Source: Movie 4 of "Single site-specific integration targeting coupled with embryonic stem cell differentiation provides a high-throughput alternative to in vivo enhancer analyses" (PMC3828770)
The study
The authors test DNA enhancers in mouse embryonic stem (ES) cells. One copy of an enhancer, the Hsp68 minimal promoter and the yellow fluorescent reporter Venus is inserted at the Hprt locus of HM-1 ES cells, which are then differentiated in culture into embryoid bodies (EBs).

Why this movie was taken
It belongs to a set of four comparing EBs from untargeted HM-1 cells, an enhancer-less control and two lines carrying enhancers (mm75, mm77) previously characterised in the heart of transgenic mice. This one is most likely mm77/Hsp68/Venus; file order suggests this, but mm75 cannot be excluded. The EB is at day 14 of a cardiac differentiation protocol (hanging drops, then suspension, then plated singly from day 7). Left: bright field. Right: fluorescence of the same EB, shown green, reporting Venus expression and so enhancer activity. Live time-lapse; frame interval, duration and scale are not given.

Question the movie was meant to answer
Which parts of the EB, if any, show reporter fluorescence, and how do they relate to any movement seen in bright field?

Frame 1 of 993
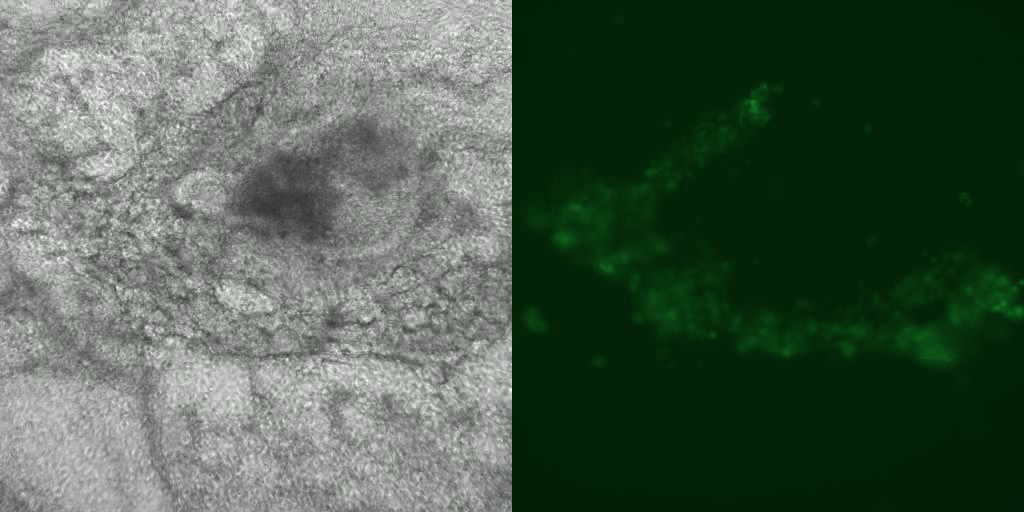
An embryoid body is a mixed tissue: by day 14, ES cells that were once alike have usually diversified into derivatives of several germ layers, often including cardiomyocytes. In those cells, calcium released at each action potential drives sarcomere shortening, and gap junctions pass excitation between neighbours, so a connected patch beats together. Here every cell should carry the same single enhancer-Hsp68-Venus copy at Hprt, so patchy Venus most likely reflects differences in cell state rather than in transgene position or copy number. The experiment asks whether the cells that switch on this heart enhancer are also the ones that move.

The enhancer already appears active in a restricted population. Venus-positive cells form a nearly continuous, bent band that skirts the dense core and follows the granular, cell-rich tissue beside and below it, with a few isolated positive clusters outside. The core and the smoother outlying areas show little signal, although thick tissue could hide some fluorescence in the core. Brightness varies along the band, probably through differences in expression, cell density and depth. Venus is long-lived, so it records accumulated expression rather than moment-to-moment enhancer activity. A cardiac identity for the band is plausible, but one still frame cannot show contraction.

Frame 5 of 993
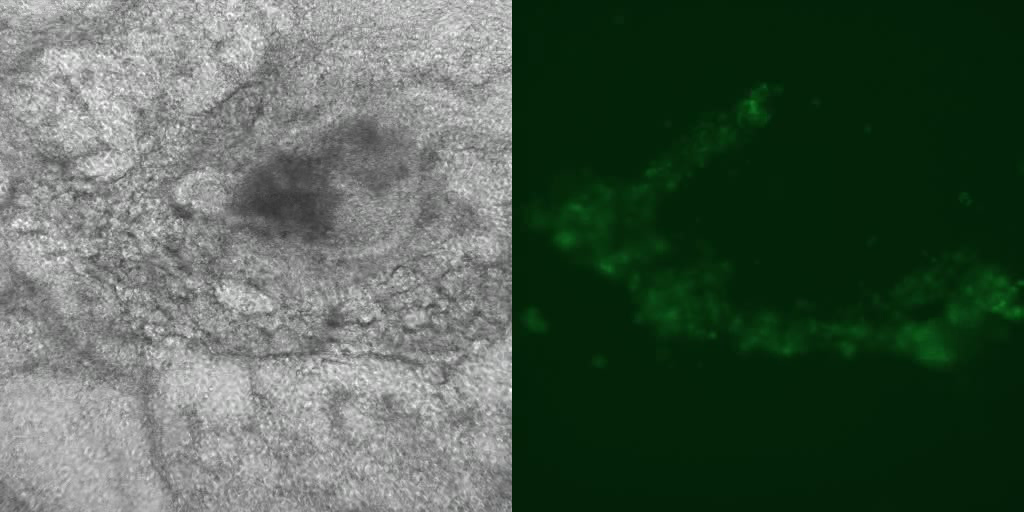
The Venus-positive tissue appears to make a small contraction. The band is still at first, then by frame 5 its labelled cells move inward together: the cluster at the bend shifts toward the core, the tip of the upper arm slides back along the arm, and the large cluster in the far lower arm moves up toward the middle of the band. Isolated positive cells outside hold their places. Such converging displacement, with stationary labelled cells nearby as a reference, points to shortening of the tissue rather than drift of the whole EB.

Calcium-triggered sarcomere shortening in coupled cardiomyocytes would draw the band inward in this way. However, the shift is small and no relaxation or repeat has yet been seen, so rhythmic beating is not shown.

The bright-field tissue at the same place is still. The two views may therefore not have been recorded at the same moment, so timing cannot be compared directly between them.

Venus keeps the same pattern and brightness, as expected for a stable reporter: mechanical activity can move labelled cells without any change in enhancer activity.

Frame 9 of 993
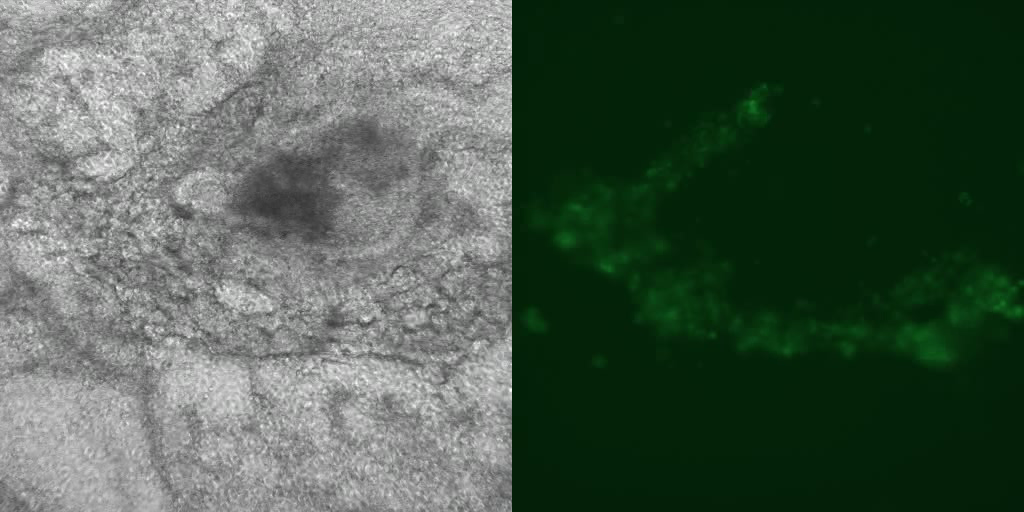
The Venus-positive band stays drawn in over this interval while the bright-field tissue is mechanically quiet. The labelled clusters at the bend, the upper tip and the far lower arm remain displaced toward the middle of the band, with at most a partial return in the lower arm, and the granular tissue, oval patch and core in bright field do not move.

The lack of full recoil does not argue against a contraction, because the labelled cells have not yet gone back. Relaxation would require calcium to be pumped back into the sarcoplasmic reticulum or out of the cell, and the stretched surroundings to recoil; the shortened phase may simply outlast these few frames. The quiet bright field fits rest between beats if it was recorded at a different moment from the fluorescence. A passive, one-off shift also remains possible until a return or repeat is seen.

The Venus pattern is unchanged, so the same cells remain marked as having used the enhancer.

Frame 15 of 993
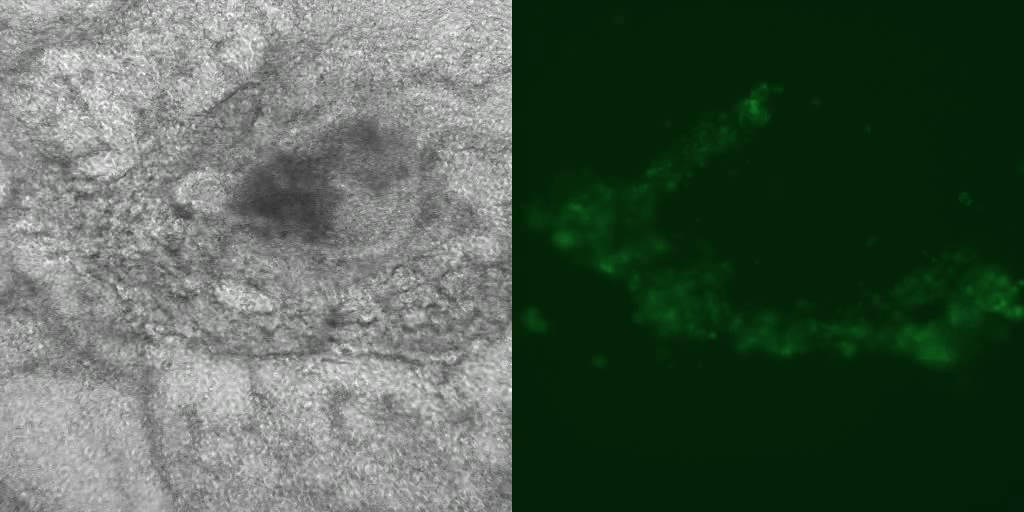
The embryoid body makes its first clear bright-field beat, and the contraction is shared along the whole Venus-marked path. At frame 11 tissue in the far lower arm is drawn inward while the bend is still at rest, and the neighbouring middle of the lower arm is pulled toward it. By frames 13 and 15 the bend is drawn in toward the core, the upper arm slides back along its length and the left part of the lower arm lifts toward the core, while the far lower arm is already easing back. The core, the oval patch and the smooth outlying tissue hardly move, so this is local shortening and not drift.

The order suggests excitation that begins in or near the far lower arm and reaches the bend a frame or two later, as expected if gap junctions pass action potentials between cardiomyocytes. One beat is not enough to establish the direction.

The labelled clusters return outward at frame 11, supplying the relaxation missing from the last interval. They do so while the bright-field tissue contracts, which indicates that the two views are out of step in time. Venus brightness and pattern do not change.

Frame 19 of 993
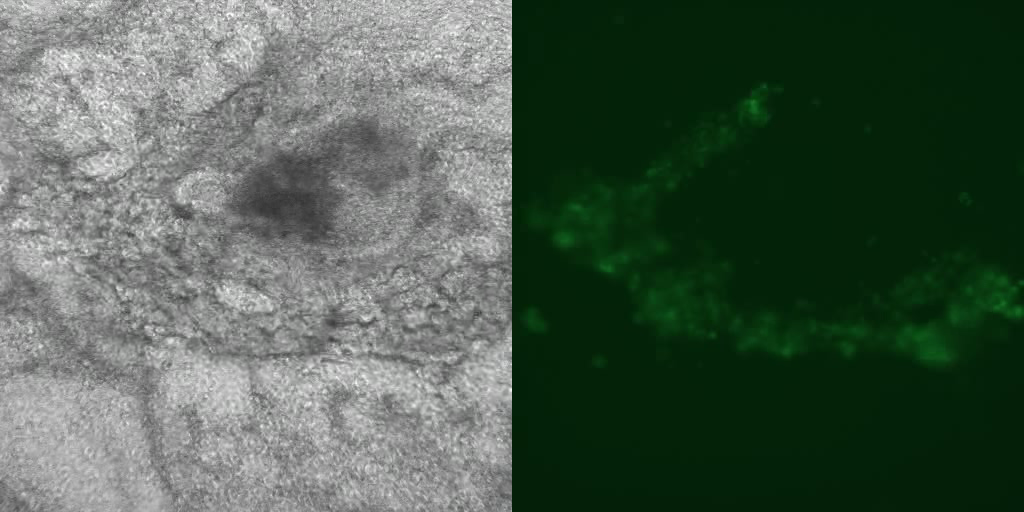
The embryoid body relaxes from its beat. The bend, upper arm and lower arm are still drawn in at first, then by frame 17 they have slipped most of the way back toward their resting positions, and by frame 19 only a small residue of displacement remains. The core and oval patch stay in place throughout. An abrupt release followed by a slower creep back fits calcium removal and sarcomere lengthening, then elastic recoil of the stretched surroundings. The change at the outer flank of the bend is therefore the end of the same beat and not a second deformation.

A complete inward pull and return within a few frames is what a twitch of coupled cardiomyocytes would give, and is hard to explain by migration, growth or refocusing. A regular rhythm has not yet been shown.

The Venus-positive cells do not move in this interval, although the bright-field tissue at the same place does. Since the labelled cells had already moved in and back earlier, the likeliest reason is that fluorescence and bright field were not recorded simultaneously.

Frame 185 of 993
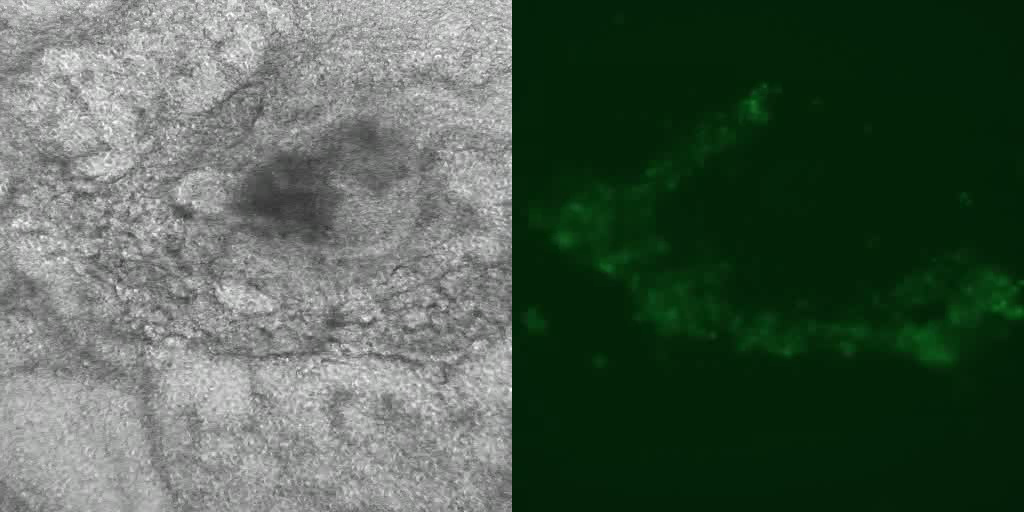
The embryoid body now beats rhythmically: nine bright-field contractions in this interval, roughly 17 to 18 frames apart, each lasting only a few frames and each followed by a return to the same resting shape. Spontaneous firing of coupled cardiomyocytes is much the likeliest cause. The bend is drawn toward the core, the upper arm shortens along its length, and the lower arm, including its far end, moves inward, while the core and oval patch stay anchored. Frame 185 itself falls in the rest between beats.

The far lower arm is often caught moving while the bend is still at rest, as at frames 29, 47 and 151, and is never clearly later. Repeated order of this kind supports a wave of excitation spreading from that end of the band to the bend.

The Venus-positive clusters move too. The bright cluster at the bend jumps toward the core and back about as often as the bright-field beats, for example at frames 181 to 183, and the upper tip moves inward with it. These jumps come several frames away from the bright-field beats, so the two views run on different clocks, but enhancer-marked cells clearly belong to the beating tissue. No new positive region has appeared.

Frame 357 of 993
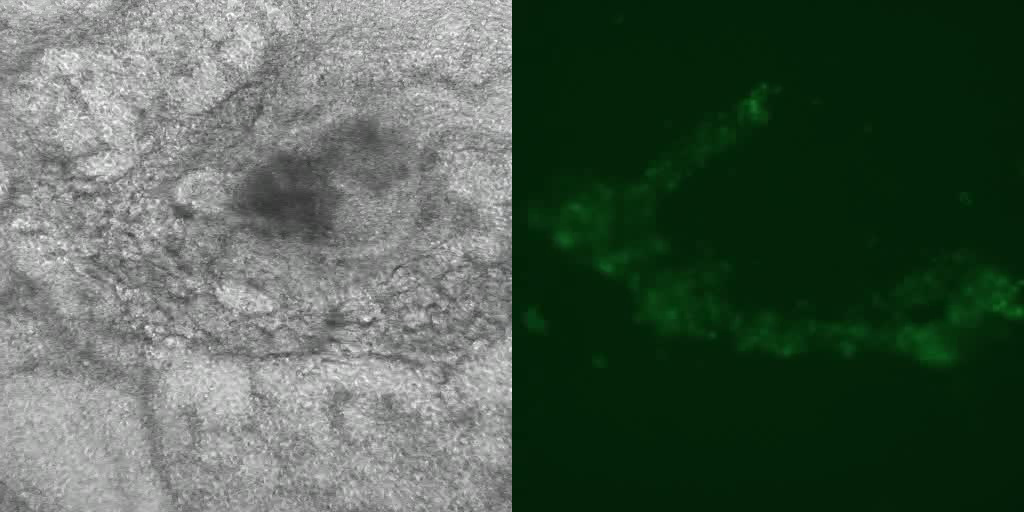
The embryoid body keeps beating with the same organisation, adding ten more bright-field contractions at nearly constant spacing. In each, the outer flank of the bend is drawn toward the core, the upper arm slides down its own length and the lower arm moves inward; all slip back within a few frames. Calcium-triggered shortening would pull the tissue in, and calcium removal and elastic recoil would release it. The core and oval patch stay nearly fixed.

The moving tissue closely follows the Venus band. Most of the enhancer-marked area is displaced at each beat, whereas most tissue outside it is almost still, with a gentler movement just beyond the bend, the upper tip and the far lower arm, as expected if contracting cells drag their neighbours. The far lower arm again moves ahead of the bend when a frame catches the onset, as at frames 221, 289 and 307.

The labelled clusters at the bend, upper tip and far lower arm also shift inward and back ten times, in the same directions as the bright-field tissue. The match is therefore at the level of labelled clusters, although it does not show that every Venus-positive cell generates force. The Venus pattern shows no net change.

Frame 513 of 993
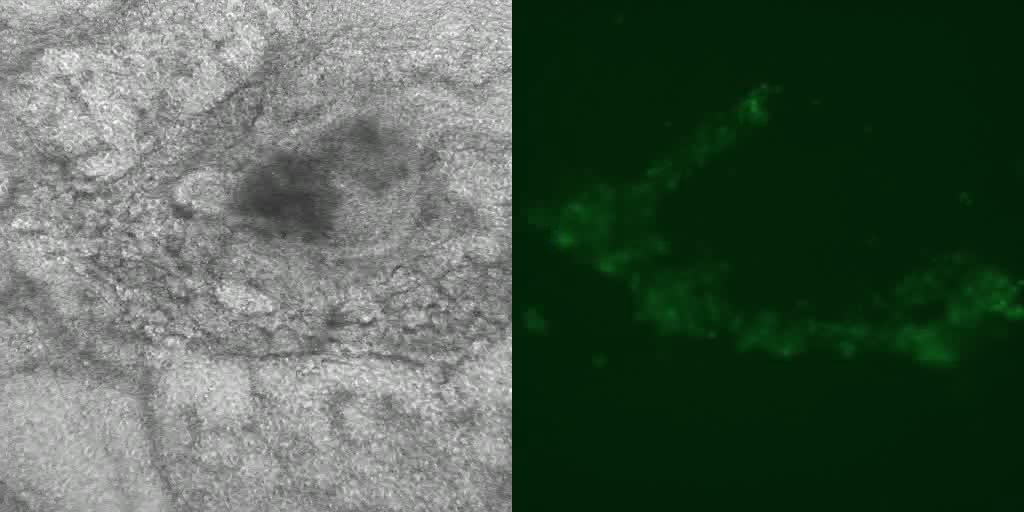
The embryoid body sustains its beat without remodelling: nine more contractions occur in this interval and each returns the tissue to the same resting shape. The latest, around frames 499 to 501, draws in the bend, the upper arm and the lower arm together, and by frame 513 all are at rest. The full return after many cycles argues against a lasting contracture, migration or tearing. The band is probably held elastically by its anchored surroundings, so each shortening is undone once calcium falls.

In other work, mouse ES-cell-derived cardiomyocytes express pacemaker-type channels and the connexins that form gap junctions (PMC4575154), which could maintain such a rhythm and recruit neighbours. Here the far lower arm is again seen moving before the bend, as at frames 377, 395 and 445, so the initiation site probably lies in or beyond that end of the band.

The Venus clusters continue their own inward jumps, for example at the bend at frames 487 and 505, and then return. Enhancer-marked cells are thus carried with the beat, or drive it. The band keeps its outline, with no clear gain or loss of labelled cells.

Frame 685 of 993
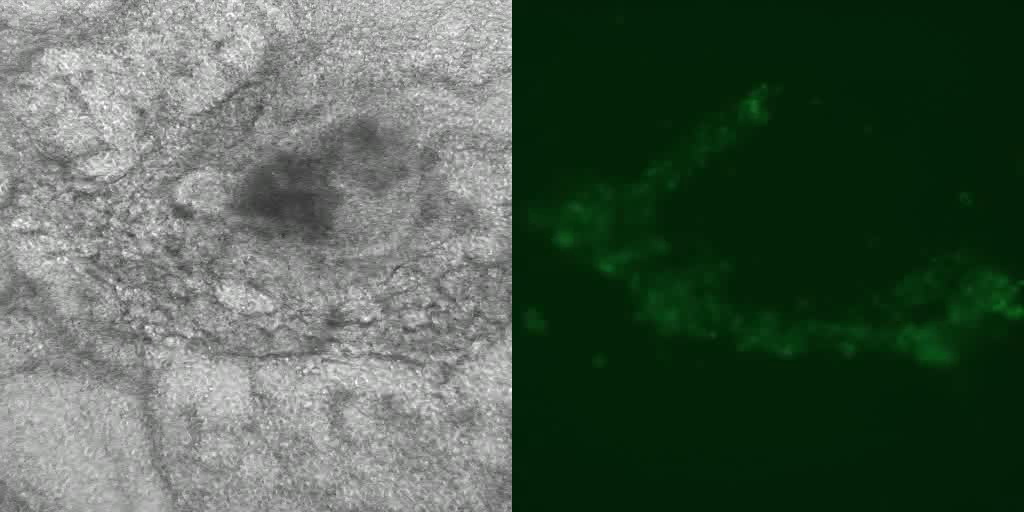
The embryoid body continues to beat, with ten more contractions and no lasting change in its tissue. In the last of these the far lower arm is already drawn in at frame 671 while the bend is still at rest; the bend and upper arm follow at frames 673 to 675, when the far lower arm has largely let go. By frame 685 everything is back in place, and the core and oval patch have stayed anchored. After so many cycles the patch has not spread, shrunk or locked in contraction, so its cardiomyocytes are probably still clearing calcium well enough to relax between beats, although calcium is not measured.

Some beats look weak at the bend, but in these the far lower arm is usually strongly displaced. The apparent weakness therefore fits snapshots that catch a travelling contraction at different stages better than real failure of the muscle.

The Venus-positive band is unchanged in pattern, and its clusters still jump inward and back, as at the bend around frame 677. The reporter-positive cells thus move as the beating tissue does, while the isolated positive cells outside stay still.

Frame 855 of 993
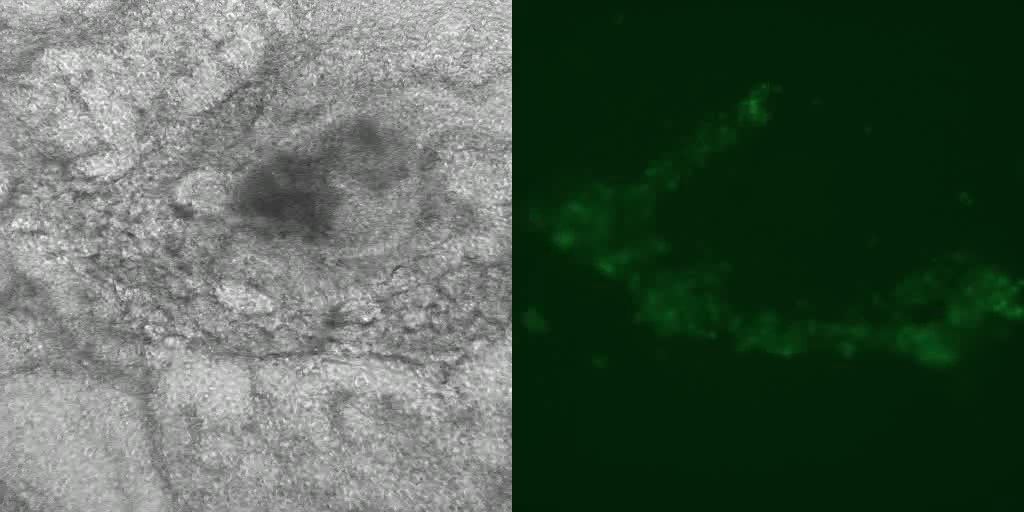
The embryoid body is still beating in the same place, with ten further contractions and no visible remodelling. In the latest cycle the whole band shifts abruptly at frame 845: the far lower arm is most displaced, the lower middle and upper arm nearly as much, and the bend partly so. A weaker residue of displacement lasts to frame 849, and the tissue is back at rest by about frame 851. This is a twitch followed by relaxation, and frame 855 lies in the pause before the next beat. Near-simultaneous movement along the band fits excitation shared through gap junctions.

The far lower arm takes part fully and tends to lead, moving before the bend at frames 739, 757 and 827. The order is the same as in earlier intervals, so the source of the rhythm appears stable.

The Venus clusters also beat, with the bend cluster drawn toward the core ten times in this interval, including frame 845. Their movement now falls close to the bright-field beats, having drifted gradually into step. A cardiomyocyte identity for cells in the band is therefore well supported by movement, though no cardiac marker is shown. The enhancer-marked population itself keeps its pattern.

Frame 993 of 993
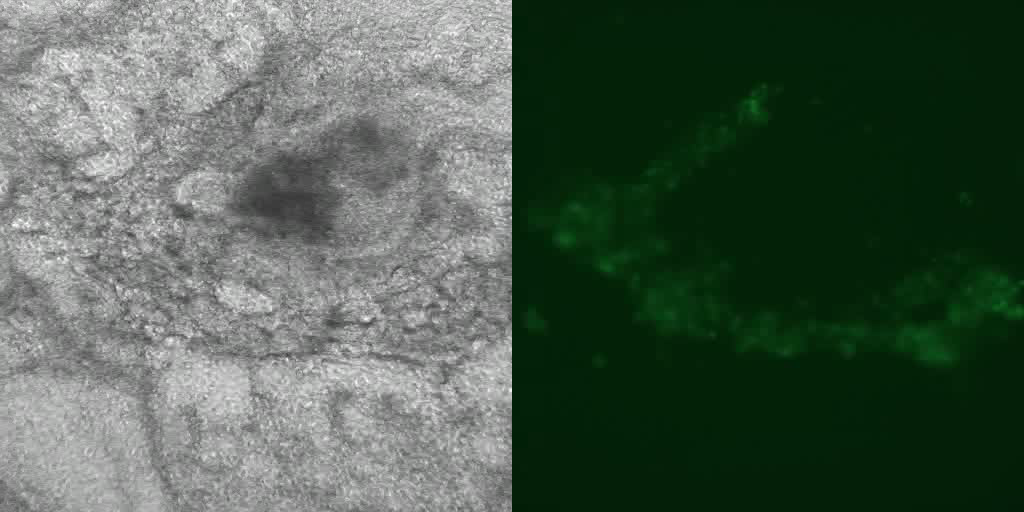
The embryoid body ends the movie still beating, with its overall structure intact. Eight more contractions occur in this interval, the last at frame 983, when the bend is drawn toward the core, the upper arm slides down its length and the lower arm moves inward; by frame 993 the tissue is at rest again. The tissue between the core and the smooth area below takes part as it has done since the first beat, because it lies along the lower arm of the band. The small dark cluster within it moves much less than the arm on either side, so it is probably a relatively passive point between two contracting stretches.

The Venus clusters also make eight inward jumps, in step with bright field to within about two frames, and the one at frame 983 coincides with the last beat. Reporter activity and movement therefore share both a region and a direction of motion, which fits enhancer activity in cardiac cells. The pattern of the band is the same as at the start, only slightly dimmer, as photobleaching would give. Without a cardiac marker or single-cell resolution, the movie cannot show that every Venus-positive cell contracts by itself, or that all beating cells express Venus.

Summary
The embryoid body behaves as a mixed tissue containing a spontaneously beating band, probably of coupled cardiomyocytes. Venus marks a bent, nearly continuous band around a dense, weakly labelled core, and the beating tissue follows that band along its whole length. From frame 11 to frame 983 bright field shows 57 contractions, on average one every 17.3 frames, each lasting only a few frames. In each, the bend is drawn toward the core, the upper arm slides down its length and the lower arm moves inward; then all return, as expected from calcium-driven shortening followed by calcium removal and elastic recoil. The core and smooth outlying tissue hardly move. When a frame catches the onset, the far lower arm moves before the bend (frames 11, 29, 151, 671), so excitation probably spreads from that end. The labelled clusters jump inward too, from frame 5 on, at nearly the same rate but first out of step with bright field and finally in step, so the two views were probably recorded separately. Venus kept its pattern and lost about a tenth of its signal, as bleaching would give.

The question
Largely answered. Venus fluoresces in the bent band and a few isolated clusters, with little in the core or smooth outlying tissue (all frames; compare 1 and 993). Rhythmic bright-field movement coincides with the band: about three quarters of the Venus-positive area is clearly displaced at a beat, against about a tenth of the rest, and this includes the far lower arm and the upper arm (frames 13, 361, 863). Labelled clusters move in the same directions as the bright-field tissue beneath them (frames 5, 181, 487, 983), which supports enhancer activity in the beating, probably cardiac, tissue. Comparable movies of untargeted and enhancer-less EBs show no such patterned fluorescence, so the signal depends on the enhancer. Some tissue just outside the band moves without label and may be dragged, and the isolated clusters are labelled without moving. The movie does not show which single cells generate force.

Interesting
First, the far lower arm leads the bend by about one frame on average, and the labelled clusters independently show the same order. This suggests one dominant pacemaker in or beyond that end of the band. I am fairly confident of the order, less so of the exact site, since the frame interval is unknown and sampling is coarse. Faster imaging with a calcium indicator would map it.

Second, beats that look weak at the bend are usually strong in the far lower arm, and the alternation recurs every few beats. Snapshots catching a travelling contraction at different stages would explain this better than real changes in force. My confidence is moderate; simultaneous, faster recording of both views would settle it.

Third, isolated Venus-positive clusters do not move, and the positive cells of the band follow the core's margin. The isolated cells could be immature, uncoupled or non-cardiac, and signals at the margin might favour the enhancer-active state, although the core may simply hide fluorescence. My confidence is low. Staining for Venus with NKX2-5, cardiac troponin T and connexin 43, in optical sections or cleared EBs followed from day 7, would test both ideas.

